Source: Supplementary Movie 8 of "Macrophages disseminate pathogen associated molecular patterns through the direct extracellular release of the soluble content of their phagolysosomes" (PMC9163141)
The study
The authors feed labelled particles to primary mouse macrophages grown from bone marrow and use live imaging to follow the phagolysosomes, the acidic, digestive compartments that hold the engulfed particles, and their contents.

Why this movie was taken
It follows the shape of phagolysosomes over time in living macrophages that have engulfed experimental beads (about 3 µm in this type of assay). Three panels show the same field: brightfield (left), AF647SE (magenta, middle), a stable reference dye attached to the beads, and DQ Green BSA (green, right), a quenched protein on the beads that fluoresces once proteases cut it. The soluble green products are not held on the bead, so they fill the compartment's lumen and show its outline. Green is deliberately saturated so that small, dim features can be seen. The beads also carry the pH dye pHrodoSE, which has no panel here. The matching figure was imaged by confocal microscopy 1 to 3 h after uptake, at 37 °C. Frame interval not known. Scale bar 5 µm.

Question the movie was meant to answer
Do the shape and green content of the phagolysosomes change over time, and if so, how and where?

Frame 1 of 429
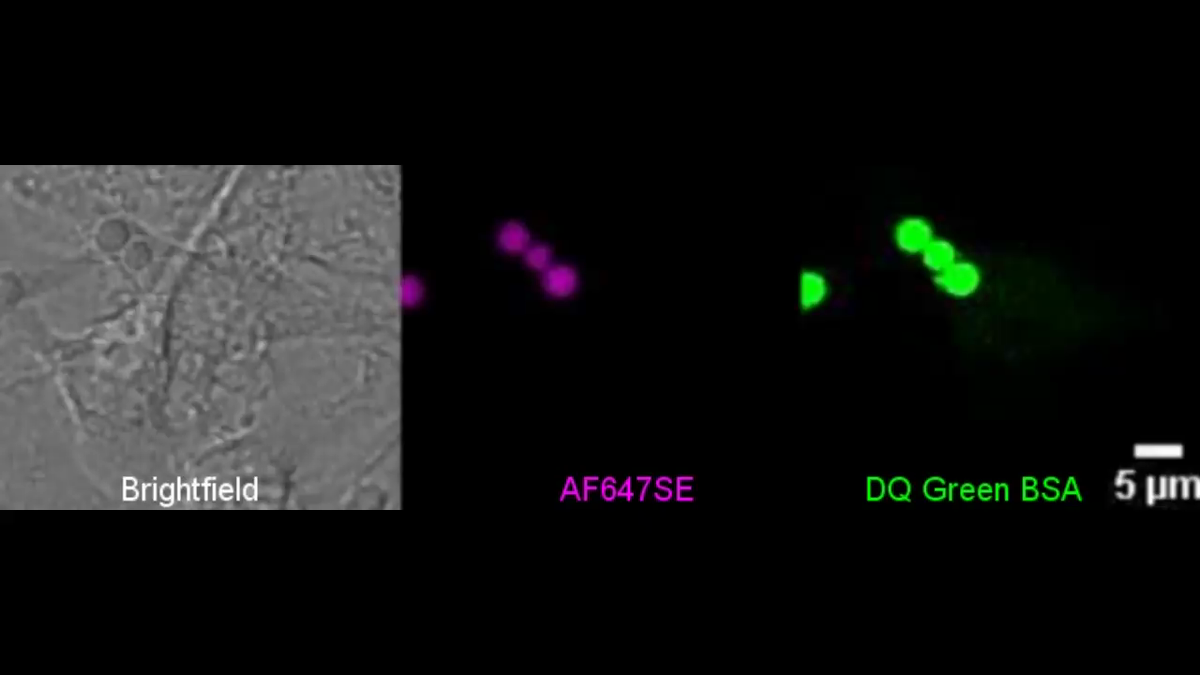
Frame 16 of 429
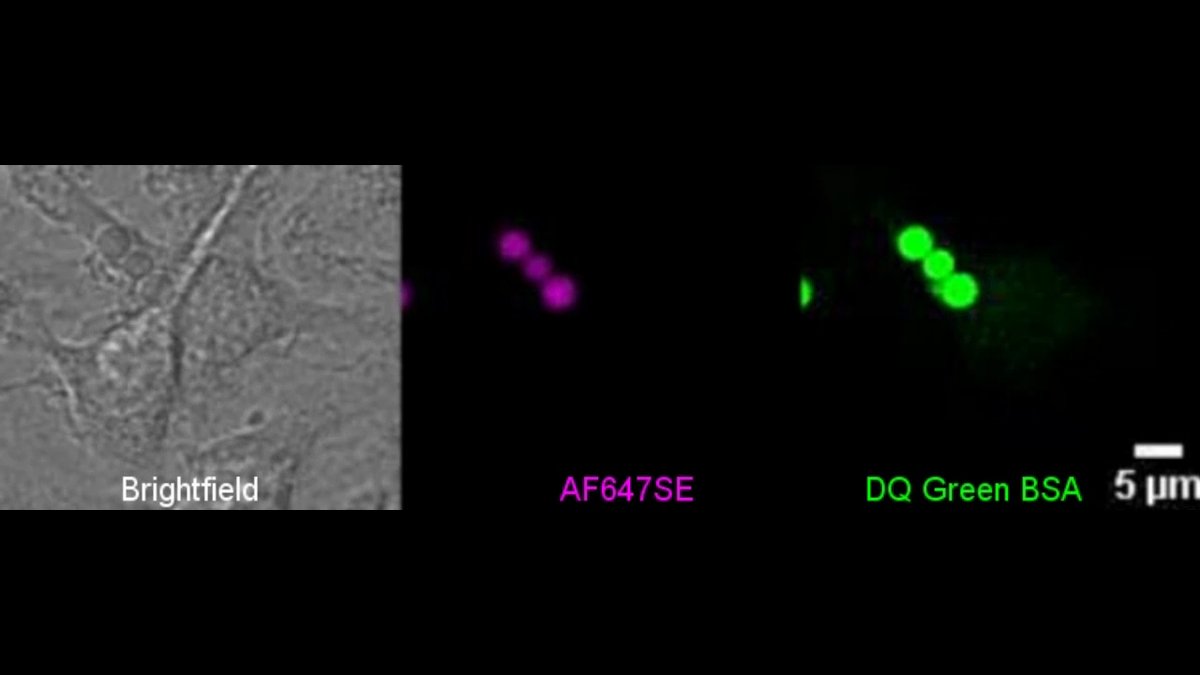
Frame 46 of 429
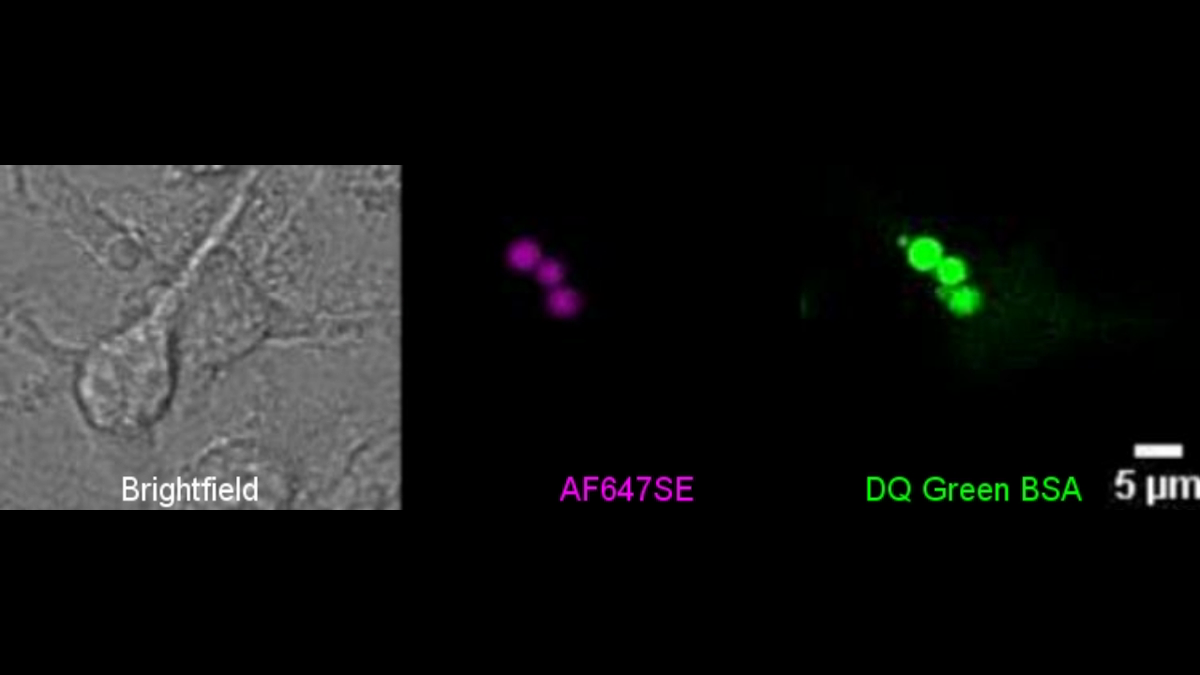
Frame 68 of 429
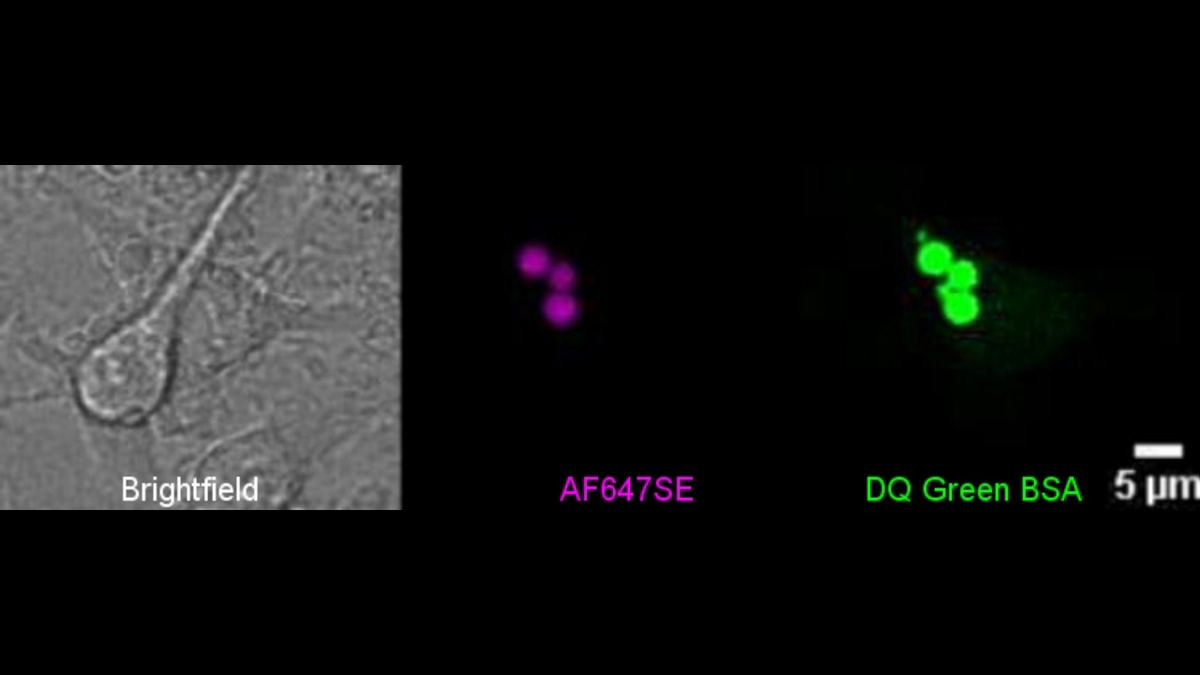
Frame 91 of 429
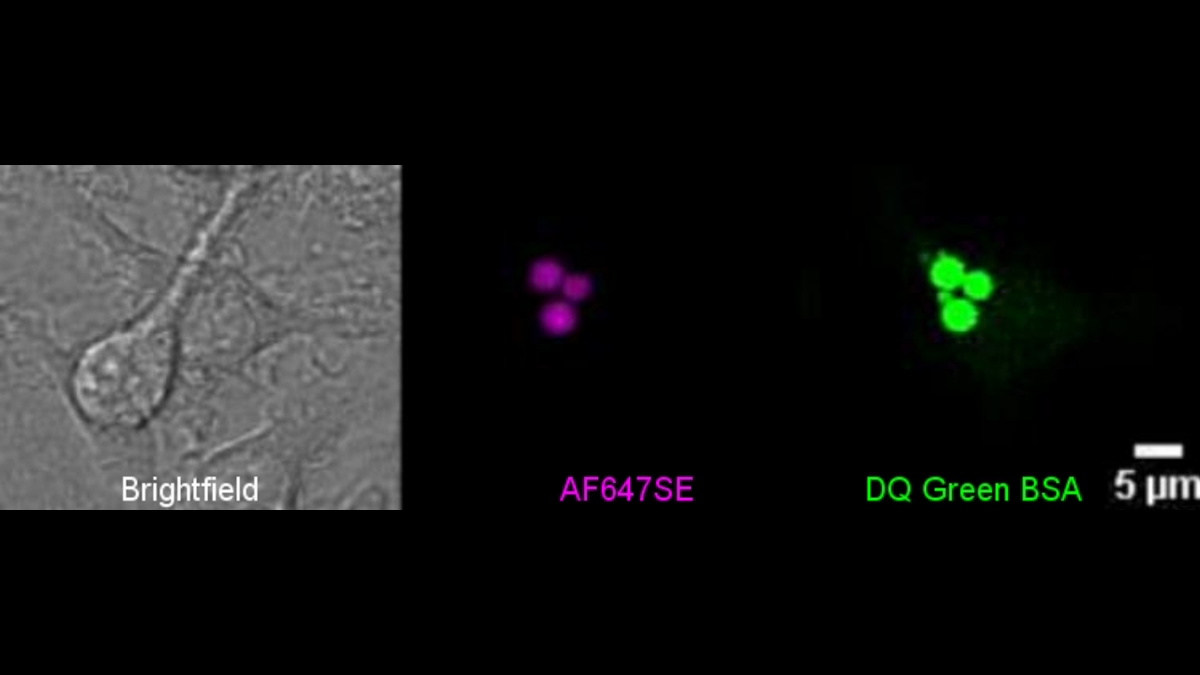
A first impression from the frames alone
Phagolysosome projections share a polarity: nearly all point away from the cell body. The frames show buds on three separate compartments, and almost all have a component pointing away from the granular cell body. The end bead's bud does so at 1-135, the outer bead's projections at 46-278, and the middle bead's buds at 143-256 and again at 403-428. This holds while the row folds and the middle bead swings round the outer one, so the direction appears set by the cell more than by the beads. Established knowledge: macrophage phagosome and lysosome tubules can be drawn along microtubules by motors. Inference: outward-directed motors on shared tracks, probably kinesin-driven, pull the buds along this arm. The notes describe each bud but not this common direction. With only three beads in one cell, the pattern could be chance.

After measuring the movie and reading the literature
Compartment buds follow neighbouring beads, not the cell
In one macrophage, small buds on three bead-filled digestive compartments mostly lay on the side away from the cell body, but in three of five bud episodes the bud turned with a touching bead and one compartment's buds often pointed partly inward, so a direction set by the cell is not supported.

The claim was that buds on three phagolysosomes share a direction, away from the host cell body, set by the cell and probably by outward motors. The tests that would settle it (many cells, a tubulin label, microtubule or motor perturbation) cannot be run on this movie. The one test that can be run came out mostly against it.

The buds are real. After collapsing 429 frames to about 58 distinct images, lobes about 0.5-1 um across persist beside each bead. They are the blebs the authors describe before sudden release. The end and outer buds are gone once their own compartments empty.

Faint green haze identifies the host as the ovoid cell right of the beads, not the granular teardrop cell. The beads lie on its left rim.

In this one cell, 60 of 70 episode images show a bud on the side away from the body. The outer bead does so in 30 of 32 lobes and the end bead in 17 of 17, but the middle bead only in 14 of 26; in its main episode 10 of 17 images point partly towards the body. So the description holds for two of three compartments. My halo cut favours it: without the cut the fraction falls from 81% to 68%.

Because the row folds, cell-set and bead-set directions can be separated. In three of five episodes the bud keeps a steadier angle to a touching bead than to the cell body (SD 8-12 versus 22-38 degrees) and its image-to-image steps follow that bead (r 0.47, p 0.032; r 0.49, p 0.017; r 0.76, p<0.001). One episode, the outer bead at 217-292, goes the other way (r -0.51), and the last is too short. These tests are uncorrected, and a shared bead centre inflates them slightly, so they weaken cell-set polarity without proving a physical link.

Chance is not excluded: p is 0.012 counting five episodes and 0.073 counting three compartments. A pull towards the nearest membrane, close to the authors' hypothesis, fits the end bead until frame 120 and not the outer bead. The cause is untested.

Movies 3 and 7 show no resolved bud and Movie 9 one fixed compartment. Fig. 7a shows two outward blebs by eye; Fig. 7b counts blebs without angle.

Verdict: real buds, already reported; a partial common direction in one cell, best explained by beads packed at the cell's edge; cell-set polarity not supported.

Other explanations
1. Outward motors along the arm (reader's reading): fits the outer bead's bud (30/32 lobes away) and detached green spots further out at 97-112, 202 and 232-255 (origin not traced). Against: middle bud partly inward in 10 of 17 images; 3 of 5 episodes turn with a neighbouring bead; no tubulin, motor or drug evidence. About 12%.
2. Buds point to the nearest plasma membrane (close to the authors' contact idea): end bud about 30-48 deg from the nearest haze edge in 7-120, but 71-121 deg in 127-135; outer bud 43-118 deg off in the rows printed (middle-bead rows were cut off and not read). Haze edge is a rough proxy blurred by bead glow; contact above or below the plane is invisible. About 15%.
3. Chance in one cell as sole cause: p 0.012-0.073. About 13%.
4. Saturation or halo artefact: thin crescents 3-5 px beyond the disc lie mostly on the cell-body side. Not the cause of the named buds, but removing them raises the away fraction from 68% to 81%, so small body-side buds may have been lost.

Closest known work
Nearest opened: PMC9163141, the source paper: same blebs, same movie, membrane-contact hypothesis; no direction measured. What is left as new is only the descriptive angle measurement in one cell. PMC7946854 (opened, passages): review; phagosomes move to the perinuclear region by dynein, and it cites Harrison 2003 on phagosome protrusions along microtubules with Rab7/RILP. Same: protrusions on phagosomes; differs: inward dynein transport, no release blebs. Harrison itself (PMC193691) could not be opened, known by title only. PMC5455985 (opened, passages): maturation review, cites Harrison; no bud direction in the passages read. PMC11581207 (opened): nothing relevant on tubules. PMC3240744 (abstract only): Arl8 and SKIP link lysosomes to kinesin-1; whole lysosomes, not blebs. PMC7156633 (abstract only): kinesin-1 in scission of tubules from early endosomes in dendritic cells; different compartment.

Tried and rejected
Nearest cell edge as target: inconsistent between and within beads. Granular teardrop cell as host: the haze matches the ovoid cell instead. Rim crescents treated as halo, with the cut's effect reported. Movie 3 as second test: no buds resolvable. Haze centre late in the movie: haze area falls from 11943 to 1475 px, so a fixed centre was used alongside. Smooth-trend correlations (r 0.98, 0.88) were replaced by step-to-step tests, which are weaker (0.47, 0.76).

